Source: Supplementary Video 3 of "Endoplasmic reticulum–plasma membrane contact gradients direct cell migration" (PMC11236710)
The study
The authors film cultured human cells moving on narrow fibronectin stripes, on flat surfaces, in wounded cell sheets and inside collagen gels. They ask how the places where the ER lies very close to the plasma membrane are arranged in moving cells, and whether this arrangement matters for migration.

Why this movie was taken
It is the three-dimensional case. A human retinal pigment epithelial cell (RPE-1 line) is filmed live in a 0.5 mg/ml collagen matrix, with no drug or knockdown mentioned. The cells stably express two markers. Green is MAPPER–mVenus, a reporter anchored in the ER that also binds the plasma membrane where the two lie within about 25 nm, so it marks ER–plasma membrane contact sites. Red is mTurquoise–CAAX, a plasma membrane marker. Single merged panel; one image every 2 min for 120 min, with the clock printed at top right. Scale bar 10 µm. Spinning-disk confocal imaging; it is not stated whether each frame is a single plane or a projection.

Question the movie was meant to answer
Where are ER–plasma membrane contacts located in a cell in a 3D matrix, and how does their arrangement relate to the cell's shape and movement over time?

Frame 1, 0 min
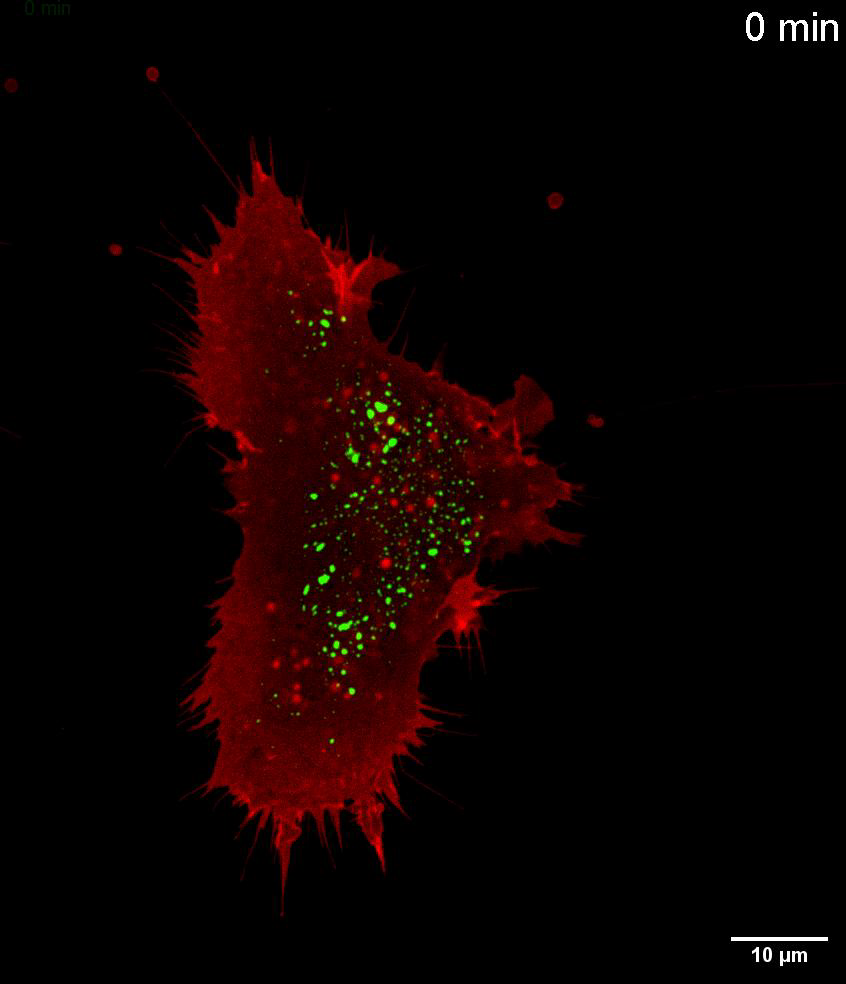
This RPE-1 cell is spread in collagen with its ER-plasma membrane contacts already unevenly arranged. At these contacts, tether proteins hold the ER within tens of nanometres of the plasma membrane, where other work shows lipid transfer, calcium entry and regulation of membrane signalling by ER-resident enzymes. Migration needs local actin-driven protrusion at the front and restraint and retraction elsewhere; in cells migrating on flat surfaces, contacts are reported to be sparse at the front and denser toward the rear. The movie asks whether a similar polarity exists in a 3D matrix and follows the cell as it moves.

MAPPER puncta, from tiny dots to micrometre-scale patches, fill the middle of the cell and extend toward its narrow, flap-bearing side. The CAAX-marked membrane of the broad opposite margin and both elongated ends is nearly free of them, apart from a small outlying cluster in the upper lobe. Fine spikes, probably filopodia and some retraction fibres, ring these contact-poor margins. CAAX spots without MAPPER are probably endosomes or other vesicles. The broad margin may be the front, but one frame cannot show direction. Contacts may also be underrepresented on surfaces outside the imaged plane.

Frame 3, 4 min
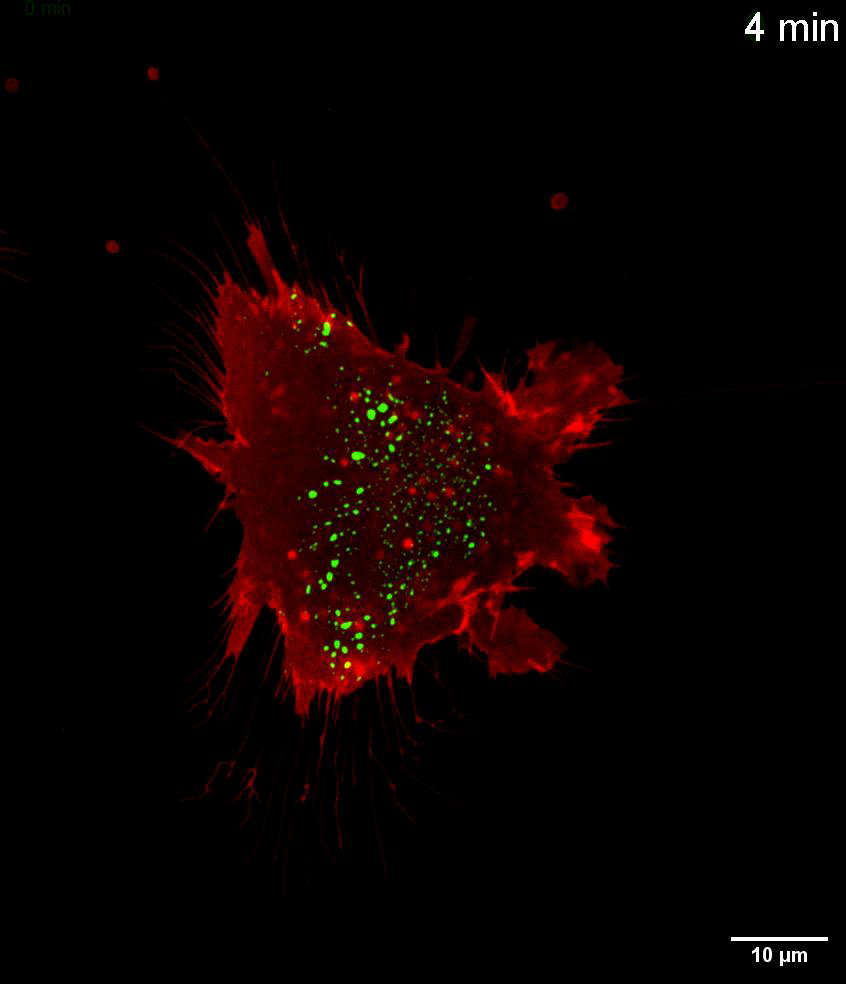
The cell is retracting its two elongated ends while pushing out membrane on the flap-bearing side, so my suggestion that the broad opposite margin might be the front now looks wrong. The upper end shortens by roughly 10 µm, mostly in the second two minutes, and the lower end by roughly 14 µm over both steps; they leave long, thin CAAX-marked retraction fibres still attached outside the cell. Actomyosin contraction with release of adhesions probably drives this. Meanwhile three lamellipodium-like sheets grow from the flap side, probably by Rac- and Arp2/3-driven actin assembly.

The contacts do not travel with the edges. Most large MAPPER patches stay nearly in place, so the withdrawing membrane comes up to them and the lower group now lies close to the retracted edge. This nearness thus comes from loss of contact-poor membrane, not from new contacts forming there. The new sheets carry almost no MAPPER, perhaps because ER lags behind the fast-growing actin network. That fits a contact-poor front, though net movement is not yet evident.

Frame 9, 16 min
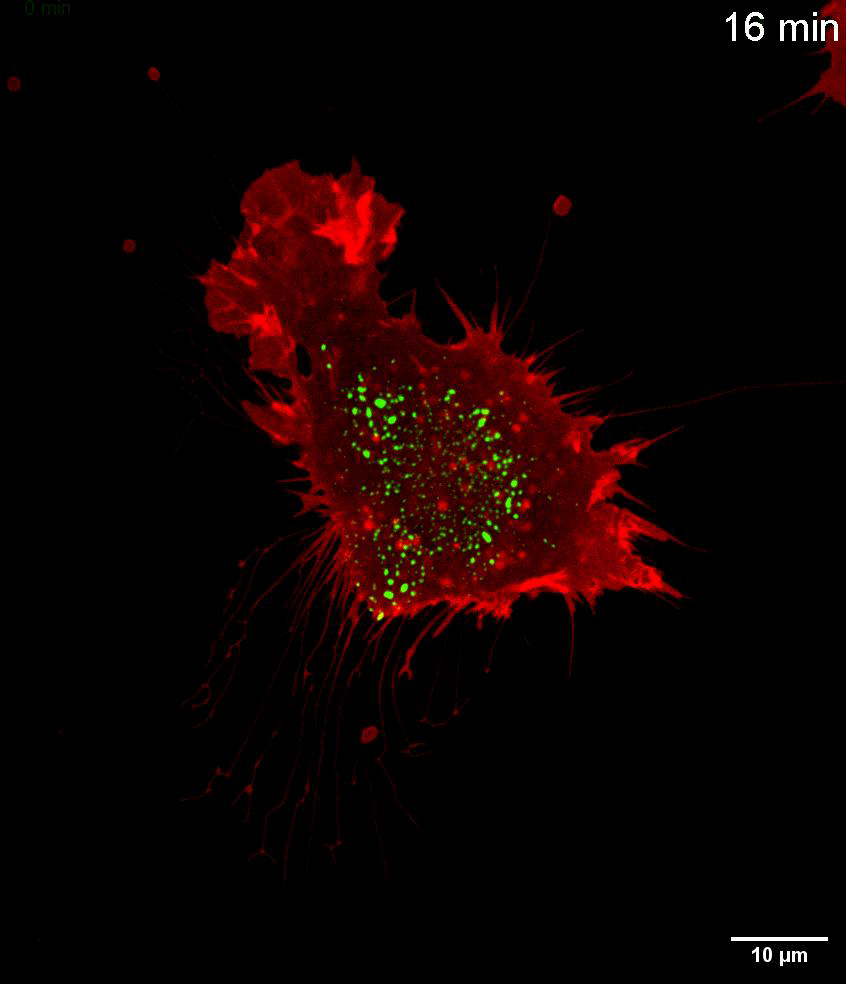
The cell is switching its main protrusion to a new site, so the flap side I favoured as the front was not a stable one. Until about 8 min the broad margin withdraws by 7-10 µm, drawing out retraction fibres, while the flaps opposite lengthen. The upper flap then subsides and the lower shortens last. From 10 min a ruffled sheet grows from the recently retracted upper corner, accelerating to roughly 3 µm/min; renewed Rac/Arp2/3 activity there is likely.

This sheet is almost free of MAPPER, with a few puncta at its base. The small upper-lobe cluster shrank to a few puncta as that corner retracted, before the sheet expanded, perhaps through contact disassembly. Along the flap-side border of the contact field, larger MAPPER patches appear from 10 min, as the upper flap subsides. Contacts may enlarge where protrusion wanes, though cause and effect are unresolved. The large upper patches stay put, but the lower group shifts inward with its retracting corner, so contacts are not always stationary.

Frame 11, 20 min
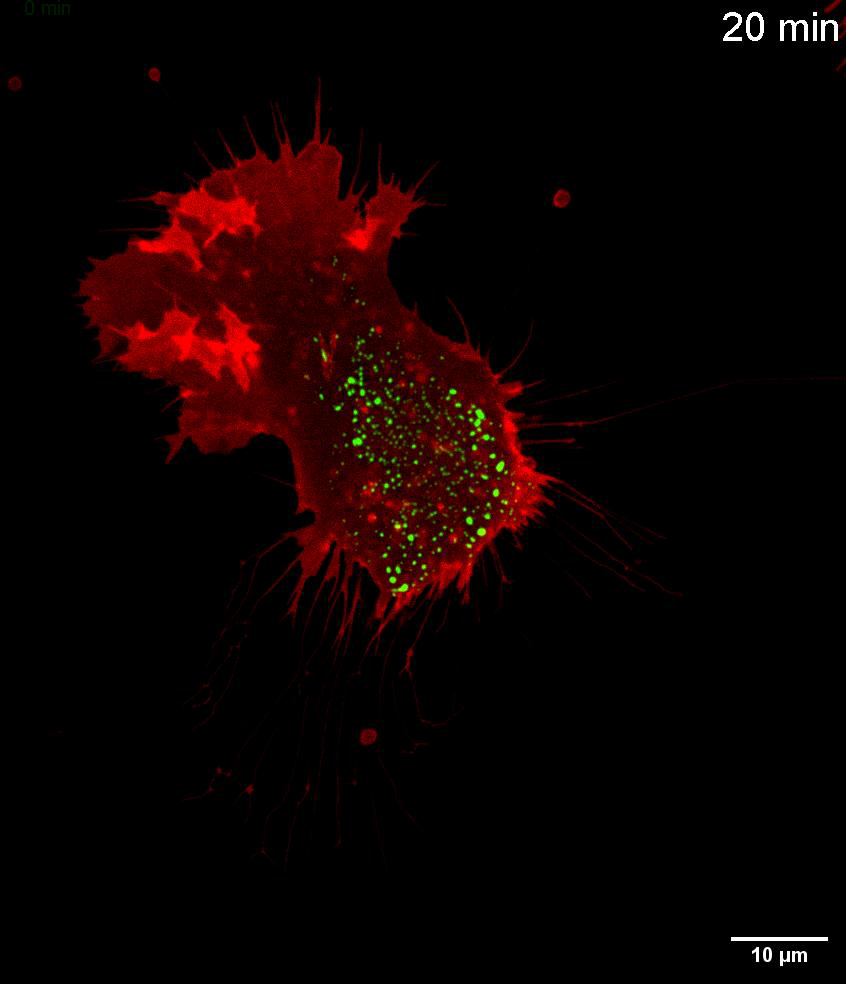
The cell now has a clear front-rear axis, with the new sheet leading and the former flap side becoming the rear. The sheet fans out about 13 µm further in 4 min, keeping its roughly 3 µm/min pace, with bright, probably folded ruffles behind its edge. Over both steps, the flaps collapse by a similar distance, leaving retraction fibres. Actin assembly at one end and actomyosin contraction at the other probably act together, perhaps coupled through membrane tension.

The contacts become polarised with the cell. Large MAPPER patches along the new rear hardly move, so the edge retreats to within a few micrometres of them, again mainly by loss of contact-poor membrane. On the side facing the sheet, the large patches seen at 16 min mostly give way to smaller ones at 20 min, suggesting partial disassembly or splitting, though a shift in focus could contribute. A few faint puncta appear in the sheet's base from 18 min, probably as ER enters behind the front, which itself stays nearly contact-free.

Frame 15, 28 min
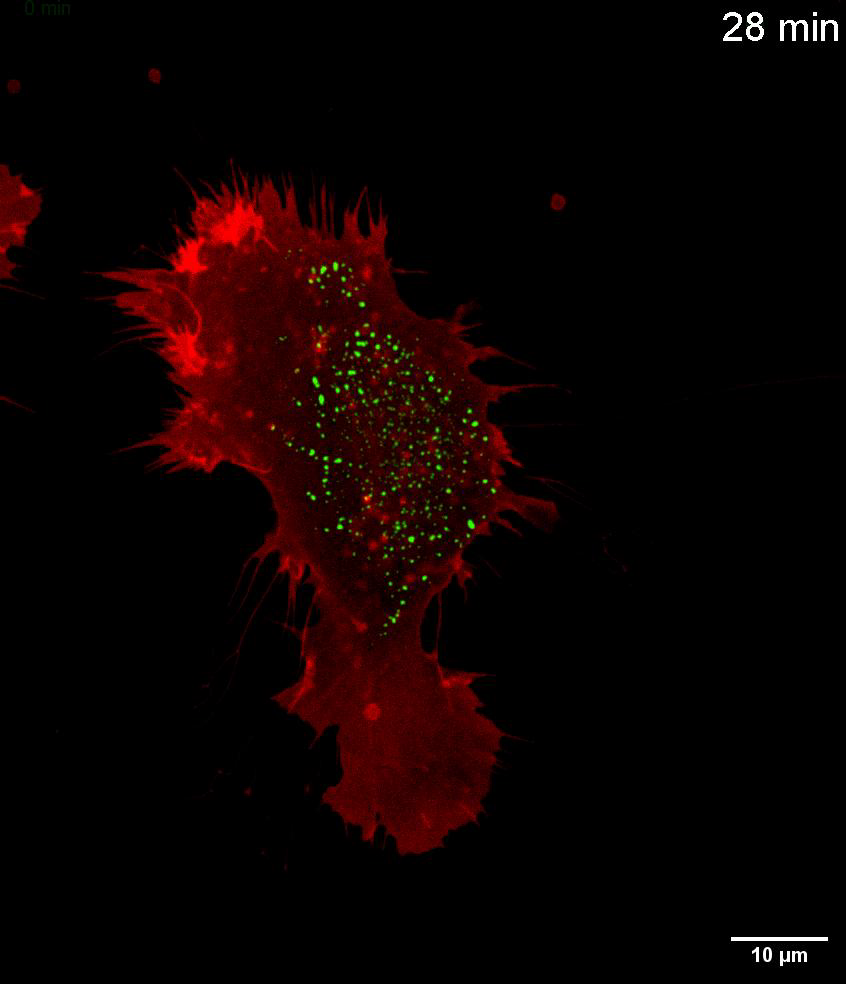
The cell has turned its axis again: the sheet I called the front at 20 min stalls and withdraws, so that polarity was transient. Its edge folds into ruffles, pulls back roughly 5-9 µm and leaves spikes, despite a short-lived lobe at 22 min. Meanwhile a narrow process shoots about 12 µm from the lower end by 22 min, pauses, then widens from 26 min into a smooth lamellipodium advancing about 3 µm/min. It regrows where this end earlier left retraction fibres, whose remaining adhesions may guide it; competition for Rac or actin could link its growth to the other sheet's decline.

In the stalling sheet's base, faint MAPPER puncta become distinct patches from 22 min without sliding in from the main field, supporting contact growth where protrusion wanes, probably as ER settles against quieter membrane. The new sheet is contact-free, with only a trail of small puncta in its neck by 28 min. Large patches shrink there and along the former rear, where a small flap emerges. But between 24 and 28 min mean patch size drops by about a quarter across the whole field, including beside the stalling sheet, so a focus shift or cell-wide change may explain this better than local protrusion.

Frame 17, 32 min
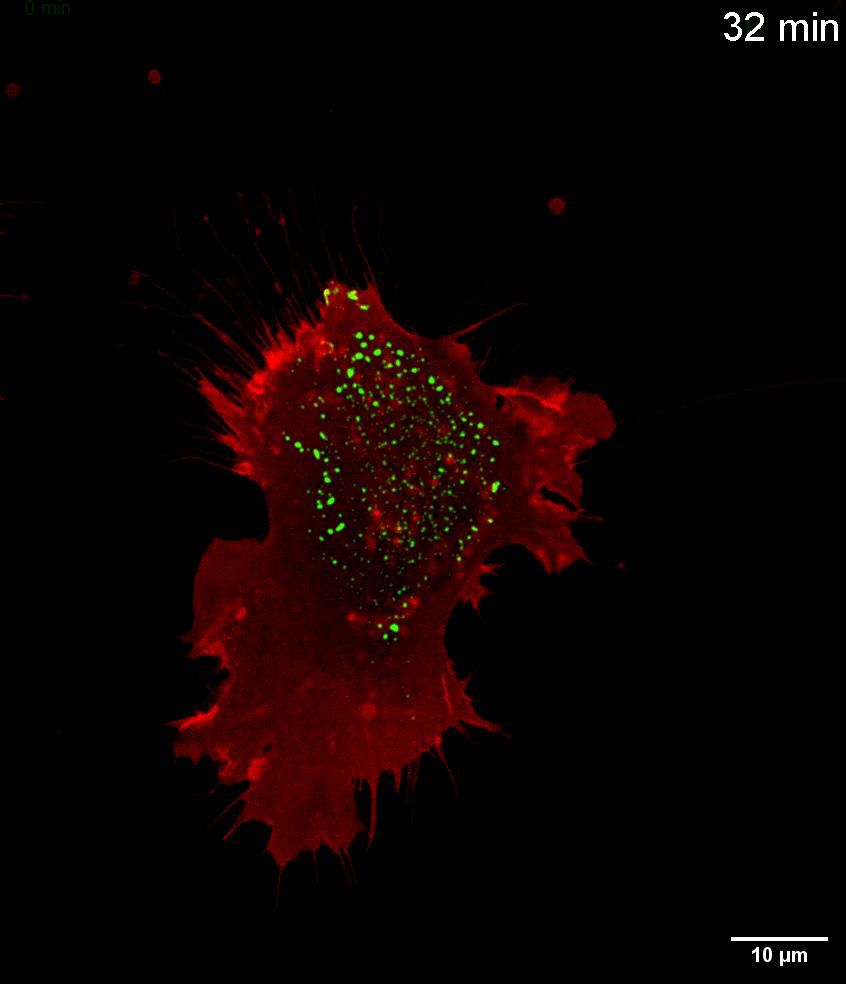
The cell now pulls in its old front as a rear while spreading at the opposite end, so the switch in axis is confirmed. The former sheet withdraws up to about 14 µm over the two steps, leaving long CAAX-marked retraction fibres; actomyosin contraction with adhesion release probably drives this. The lower sheet barely lengthens. It loses its former tip and spreads sideways by about 10 µm, a thin flap at 30 min becoming a broad lobe, while the former-rear flap grows into a ruffled sheet. Several protrusions still compete.

The contact field as a whole hardly moves. The retracting edge reaches the upper MAPPER cluster, whose puncta become larger, elongated patches at the very tip, and patches behind it also enlarge. ER and membrane may be compressed or folded there, or contacts may be expanding. The lower sheet contains only a few tiny puncta, but a large patch persists at its base, and others border the new flap. Protrusion therefore excludes contacts from the sheet without necessarily dissolving those behind it.

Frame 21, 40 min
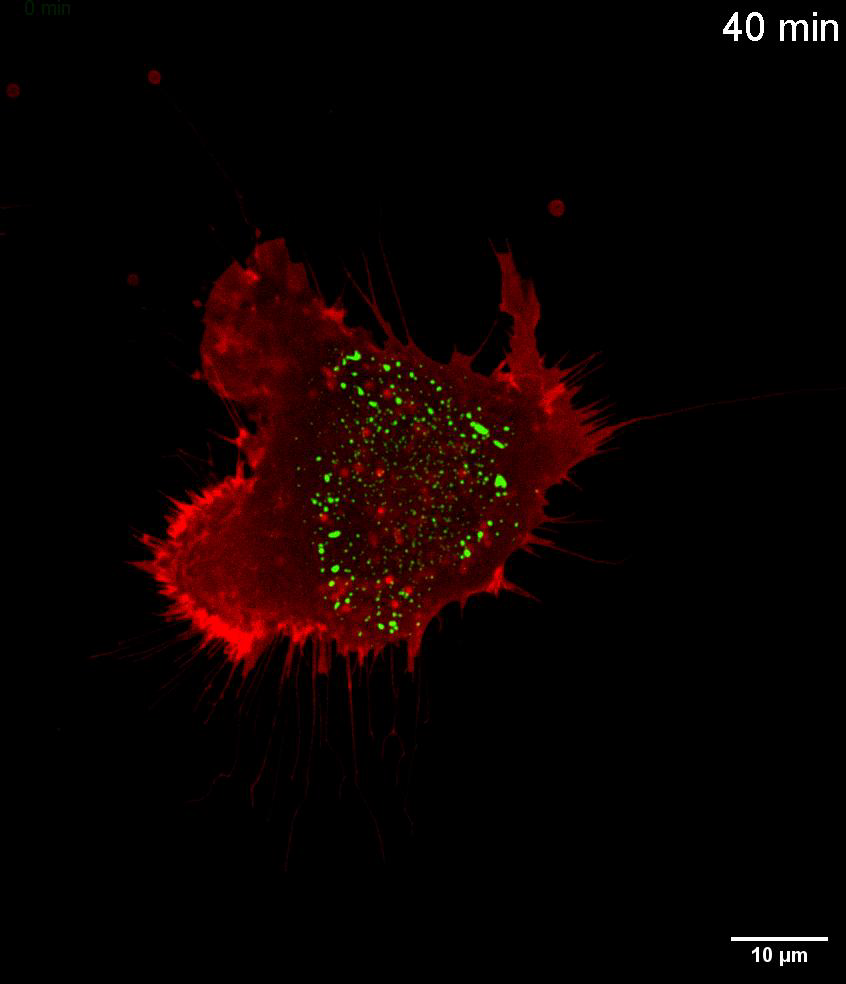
The cell abandons the lower sheet, so my "confirmed" axis switch at 32 min was premature; it is exploring with short-lived protrusions rather than keeping one front. The sheet withdraws about 20 µm, leaving long, branched retraction fibres. Meanwhile its side lobe surges roughly 10 µm by 34 min, then stalls and contracts, its rim thickening into CAAX-bright folds and spikes, probably as actomyosin contraction outpaces actin assembly. Another lobe starts at the old upper corner by 38 min and spreads rapidly by 40 min, again over ground crossed by retraction fibres, whose adhesions may favour regrowth.

The lower MAPPER group stays put until the retracting edge reaches it, whereas the upper-tip patches are drawn about 2-3 µm inward, dwindle to a few puncta by 34 min and are gone as a separate group by 36 min, either dissolved or merged into the main field. Sliding and dissolution of ER-plasma membrane junctions also accompany tail withdrawal in cancer cells (PMC3632088). Patches bordering the narrowing former-rear flap enlarge, supporting contact growth where protrusion wanes. The side lobe, however, stays almost contact-free even while retracting, so withdrawal alone does not quickly bring contacts in; ER may need longer to enter.

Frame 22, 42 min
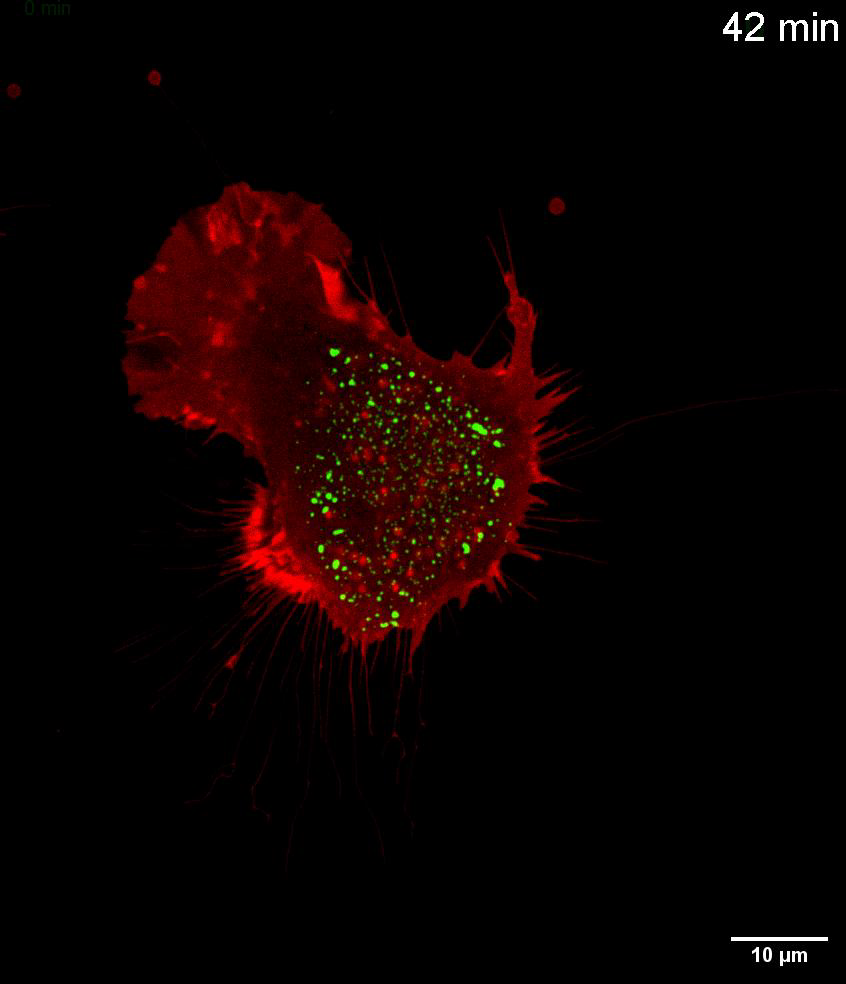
The cell concentrates its spreading into one front, the upper lobe, while pulling in competing protrusions. The lobe's sheet advances about 6-8 µm in 2 min, slightly faster than earlier sheets, and CAAX-bright ruffles form within it. Meanwhile the side lobe collapses by about 10 µm into a folded, spiky rim trailing retraction fibres, and the former-rear edge withdraws about 5-6 µm as its flap thins. Contraction may be favouring the new sheet by releasing membrane or actin for it, although a shared polarity signal would look the same. Given the earlier reversals, this axis may also be brief.

Most of the contact field stays put, so the collapsing lobe's edge closes to within about 7 µm of MAPPER patches that barely move: that lobe was lost before contacts entered it, fitting my idea that ER needs longer. The new sheet is contact-free. At its base, several patches shrink modestly and one lies about 2 µm nearer the sheet, perhaps shifted or remodelled, while large patches on the opposite side persist.

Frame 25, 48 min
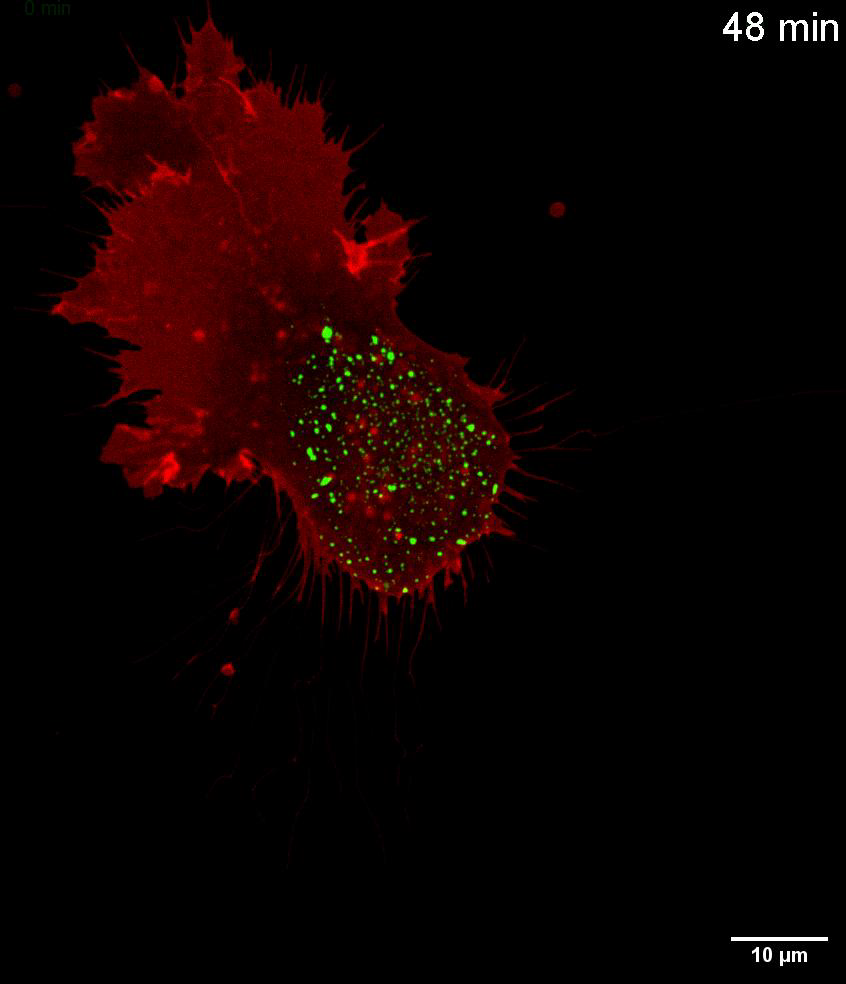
The cell keeps the upper sheet as its front and now begins to draw its body after it, so this axis has outlasted my doubt at 42 min. The sheet extends about 15 µm by 46 min, then largely stalls. Its smooth rim turns jagged and spiky and its outer side slips back about 3 µm, probably as actin assembly becomes patchy and adhesions hold only some points. Behind it, the folded side lobe and former-rear flap are absorbed and the rear edge advances about 5 µm, consistent with actomyosin contraction.

The contact field becomes more compact without moving as a block: its rear border is pushed in by about 5 µm with the edge and one leading patch advances about 2 µm, but patches in the middle and on the flanks shift by only 0.2 µm. MAPPER's balance still moves about 4 µm toward the sheet, because large rear patches shrink after 44 min while the leading patch enlarges by 46 min, before the sheet stalls. Contact turnover thus shifts the field more than transport does, and growth here does not wait for protrusion to wane. The sheet stays contact-free. Changing focus could contribute.

